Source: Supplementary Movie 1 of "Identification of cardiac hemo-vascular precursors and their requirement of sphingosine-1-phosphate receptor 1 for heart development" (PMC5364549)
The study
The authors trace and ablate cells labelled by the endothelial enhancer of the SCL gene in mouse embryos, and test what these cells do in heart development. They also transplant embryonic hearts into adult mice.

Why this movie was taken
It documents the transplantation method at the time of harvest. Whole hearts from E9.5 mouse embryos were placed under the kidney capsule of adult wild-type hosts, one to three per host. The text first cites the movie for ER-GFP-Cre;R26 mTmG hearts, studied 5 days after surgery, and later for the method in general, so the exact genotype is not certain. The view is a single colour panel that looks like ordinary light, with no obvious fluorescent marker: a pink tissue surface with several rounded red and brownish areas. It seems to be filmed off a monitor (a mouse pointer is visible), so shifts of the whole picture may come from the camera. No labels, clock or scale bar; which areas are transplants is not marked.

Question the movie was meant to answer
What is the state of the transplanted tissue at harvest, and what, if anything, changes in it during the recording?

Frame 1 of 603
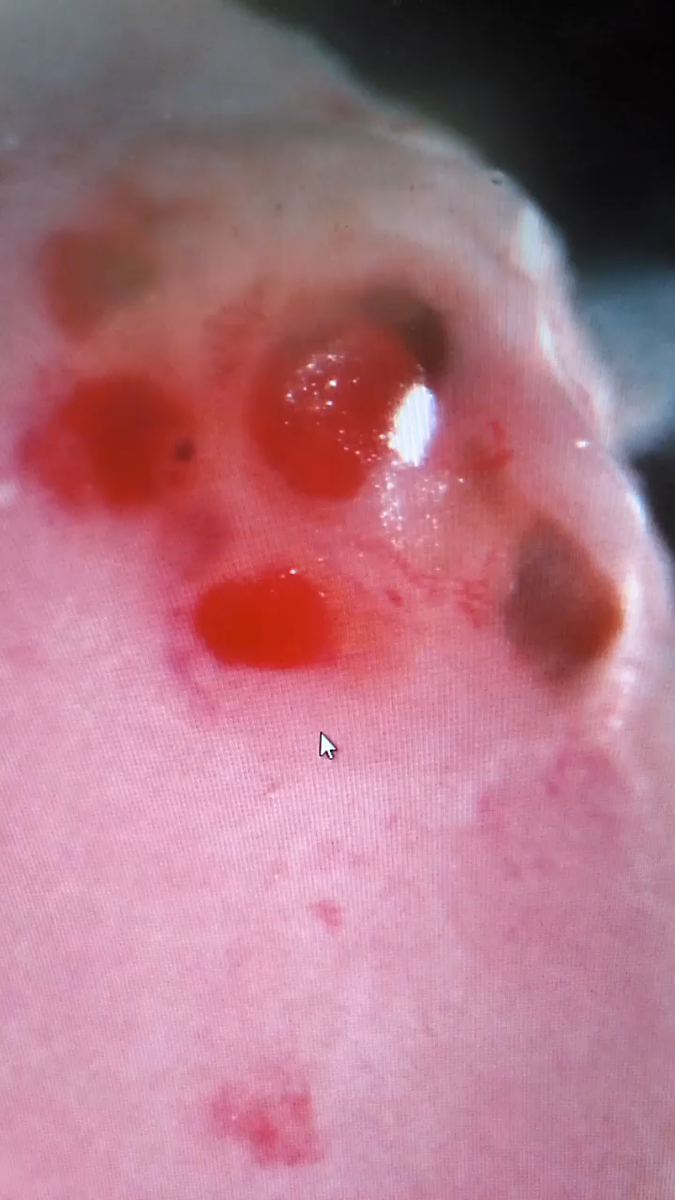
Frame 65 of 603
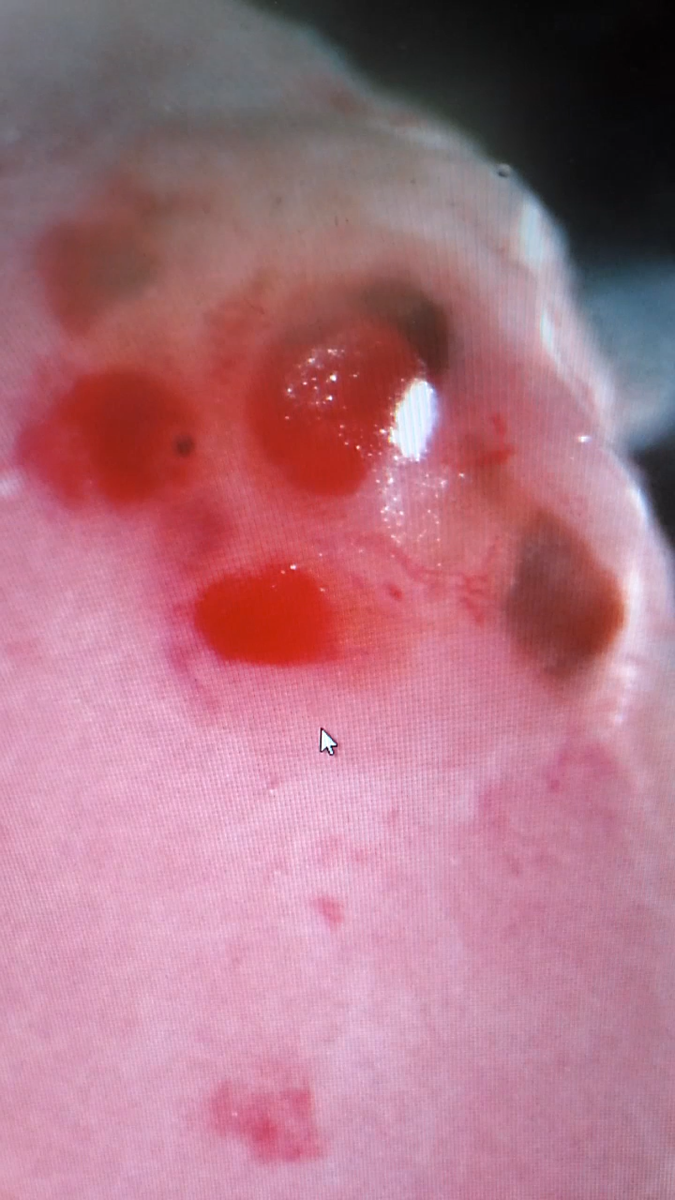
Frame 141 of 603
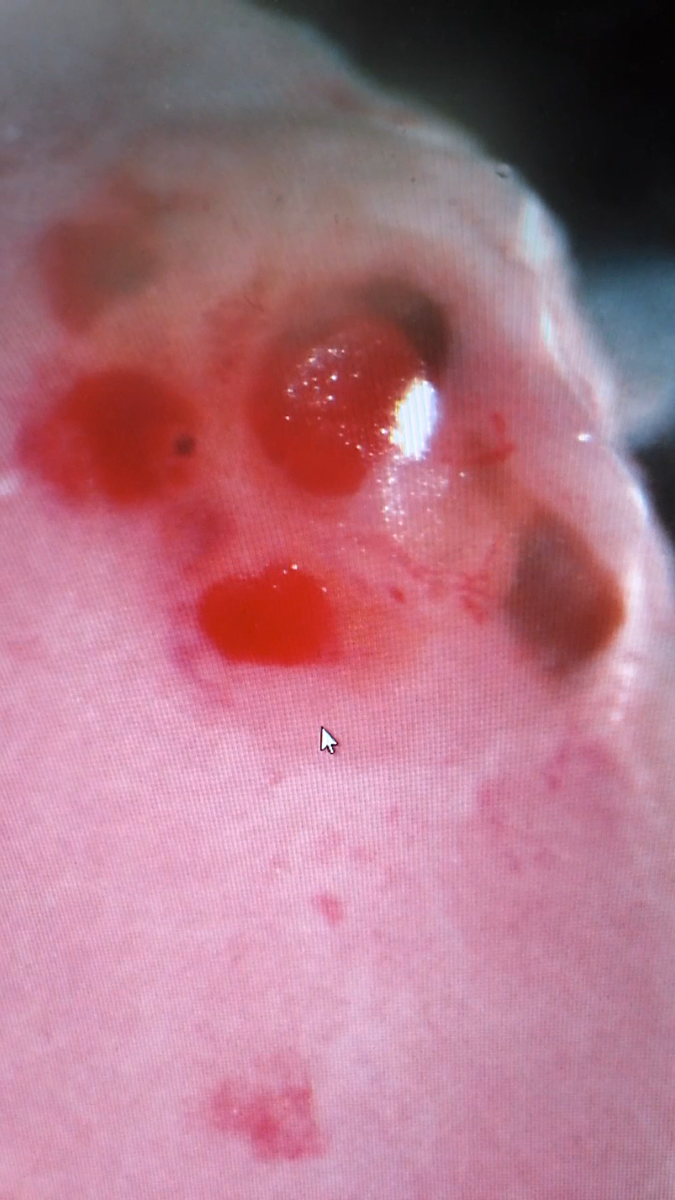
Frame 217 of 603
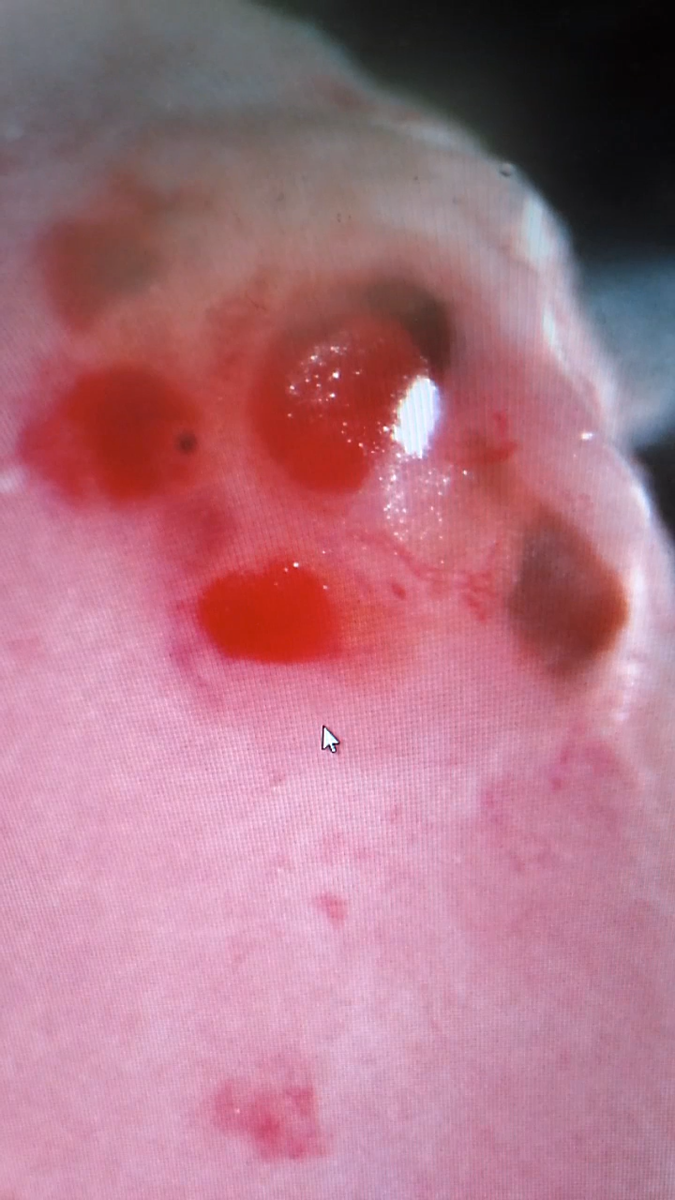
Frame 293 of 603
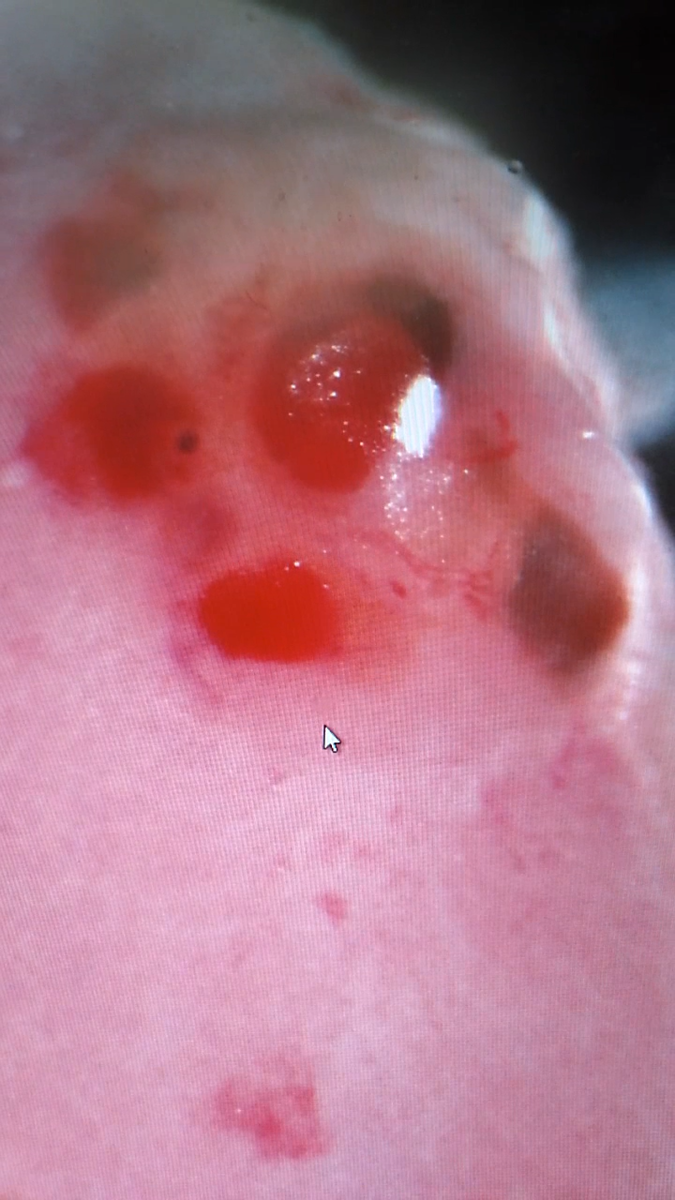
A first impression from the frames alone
Graft tissue contracts regularly at harvest, and the pull centres on pale tissue, not on the blood-rich swellings. Seen: nine brief, reversible pulls peak near frames 17, 77, 141, 209, 279, 347, 413, 477 and 545. The vivid swelling moves toward the pale dome and its outline shrinks by about 2-4%. Nearby structures move less, and cortex on the other side moves slightly inward. The pointer does not jump. Known: embryonic myocardium generates its own rhythm without nerves. Inference: living donor myocardium under the capsule shortens and drags its surroundings, so the reddest tissue may not be the beating heart. A shallow host breath, with a quick pull and a long pause, is the main rival, because the background does not say whether the kidney was still attached to a living host.

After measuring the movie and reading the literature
Transplanted embryonic heart beats under kidney capsule
Tissue in, beside and below one bright-red swelling shortens nine times at a steady pace, as expected for the beating embryonic heart graft that the paper already reports, and the pull centres just outside the red swelling in all nine beats.

What could not be tested comes first. No stain or reporter is registered to this view, and there is no breathing record and no second movie. The cause and tissue type are therefore inferred, and everything counted is nine pulls in one kidney.

Whole embryonic mouse hearts were placed under the kidney capsule of adult hosts and filmed at harvest. The first reader saw nine brief pulls and proposed that the beating muscle is pale tissue, not the blood-rich swellings.

The pulls are real. With the mouse pointer as camera reference, the left edge of the bright-red swelling jumps 4-5 pixels in all nine, against a baseline scatter of 0.34 pixels, every 65.9 ± 2.6 frames. Frame rate is unknown, so beats per minute cannot be stated.

The motion is a local contraction. Tissue above moves down and cortex below moves up. Area falls in 9 of 9 beats in three places: below the bright-red swelling (3.8%), in the orange-pink tissue to its right (2.8%) and across the swelling itself (2.3%). Distant cortex and the top and left red swellings shorten in 0 of 9. A rigid synthetic shift gives no strain, so simple whole-kidney motion does not explain it; tilting or squeezing by the host is unlikely but not excluded.

The location is partly as proposed. The pull converges outside the bright-red swelling in 9 of 9 beats. A synthetic contraction limited to that swelling would converge inside it and would not compress the tissue below or to the right. Three results go against the proposal. The bright-red swelling also shortens, though its strain is overstated by the method. The shiny dome higher up shows almost no strain at standard smoothing, and about -0.5% with stronger smoothing. The brown swelling shortens in 7 of 9 beats, so the active area may reach it. The simplest reading is one graft with muscle around a blood-filled lumen. Fig 4f and Supplemental Fig 1 show such blood pools inside larger grafts, but not in this specimen as far as can be told.

The main finding is not new. The paper says that the grafts were beating and cites this movie, its legend says a beating embryonic heart at day 7, and it reports lumens filled by red cells and no beating after precursor ablation. An earlier study reported fetal mouse hearts under the kidney capsule beating at about 70 per minute for up to a year (PMC3285614). What remains is a strain map of one graft, a modest refinement. Registering such a map to troponin and donor-reporter sections of the same kidney would show which tissue contracts.

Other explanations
1. Vivid swelling alone contracts and the pale tissue is only dragged, about 12%. For: largest displacement, -2.3% in 9/9. Against: a synthetic contraction confined to it converges at (260,630) and gives small expansion below (+0.95%) and right (+0.5%); the movie gives compression there in 9/9 and a centre about 120 px away. The synthetic field is simplified and has no elastic tissue.
2. Vivid swelling and pale tissue contract together as one chamber wall and lumen, about 35% (a variant of the best explanation). For: all three zones shorten in 9/9. A movie of the surface cannot separate wall from lumen.
3. Host breathing or gasping, about 5%. For: quick pull and long pause; whether the kidney was attached during filming is not stated. Against: opposite-side convergence; a rigid synthetic shift gives zero strain in every zone. Tilt or squeezing by breathing is not excluded.
4. Host arterial pulse, about 2%. Against: compression, not expansion; rate cannot be used because frame rate is unknown.
5. Camera or monitor artefact, under 1%. Against: pointer has no consistent jump and nulls are near zero.
6. Renal pelvis peristalsis, about 2%. Against: convergence at a surface site. Not tested directly.

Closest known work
PMC5364549 (source; opened, passages, Methods, Figs 2 and 4, supplement): same movie, beating and blood-filled lumens reported; no motion measurement found.
PMC3285614 (opened by passages): fetal mouse hearts under the kidney capsule beat regularly at about 70 beats/min from 2 weeks to 12 months, with a video, and new vessels near the graft at 1 week. Same site and regular beating; differs in later times and no strain map in the passages read.
Left as new: only the map of where one graft shortens. Other hits seen as titles and abstracts only; none was closer.

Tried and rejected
Dense optical flow gave noisy strain from screen moiré; replaced by windowed per-beat tracking with the pointer masked. The first grid put the strain peak next to the static pointer. Colour segmentation leaked. A small opposite motion before each pull (at most 0.3-0.4 px), partly shared with pointer drift, is not claimed as an atrial beat. Most onset differences between regions are under the 2-frame sampling. Green darkening in and below the vivid swelling (about 2%) could be moving dark edges, so it is not read as blood ejection. My earlier claim that only one site drives the motion is withdrawn, because the brown swelling shortens in 7 of 9 beats. Fixed moiré can bias motion toward zero and was not modelled in the synthetic tests.

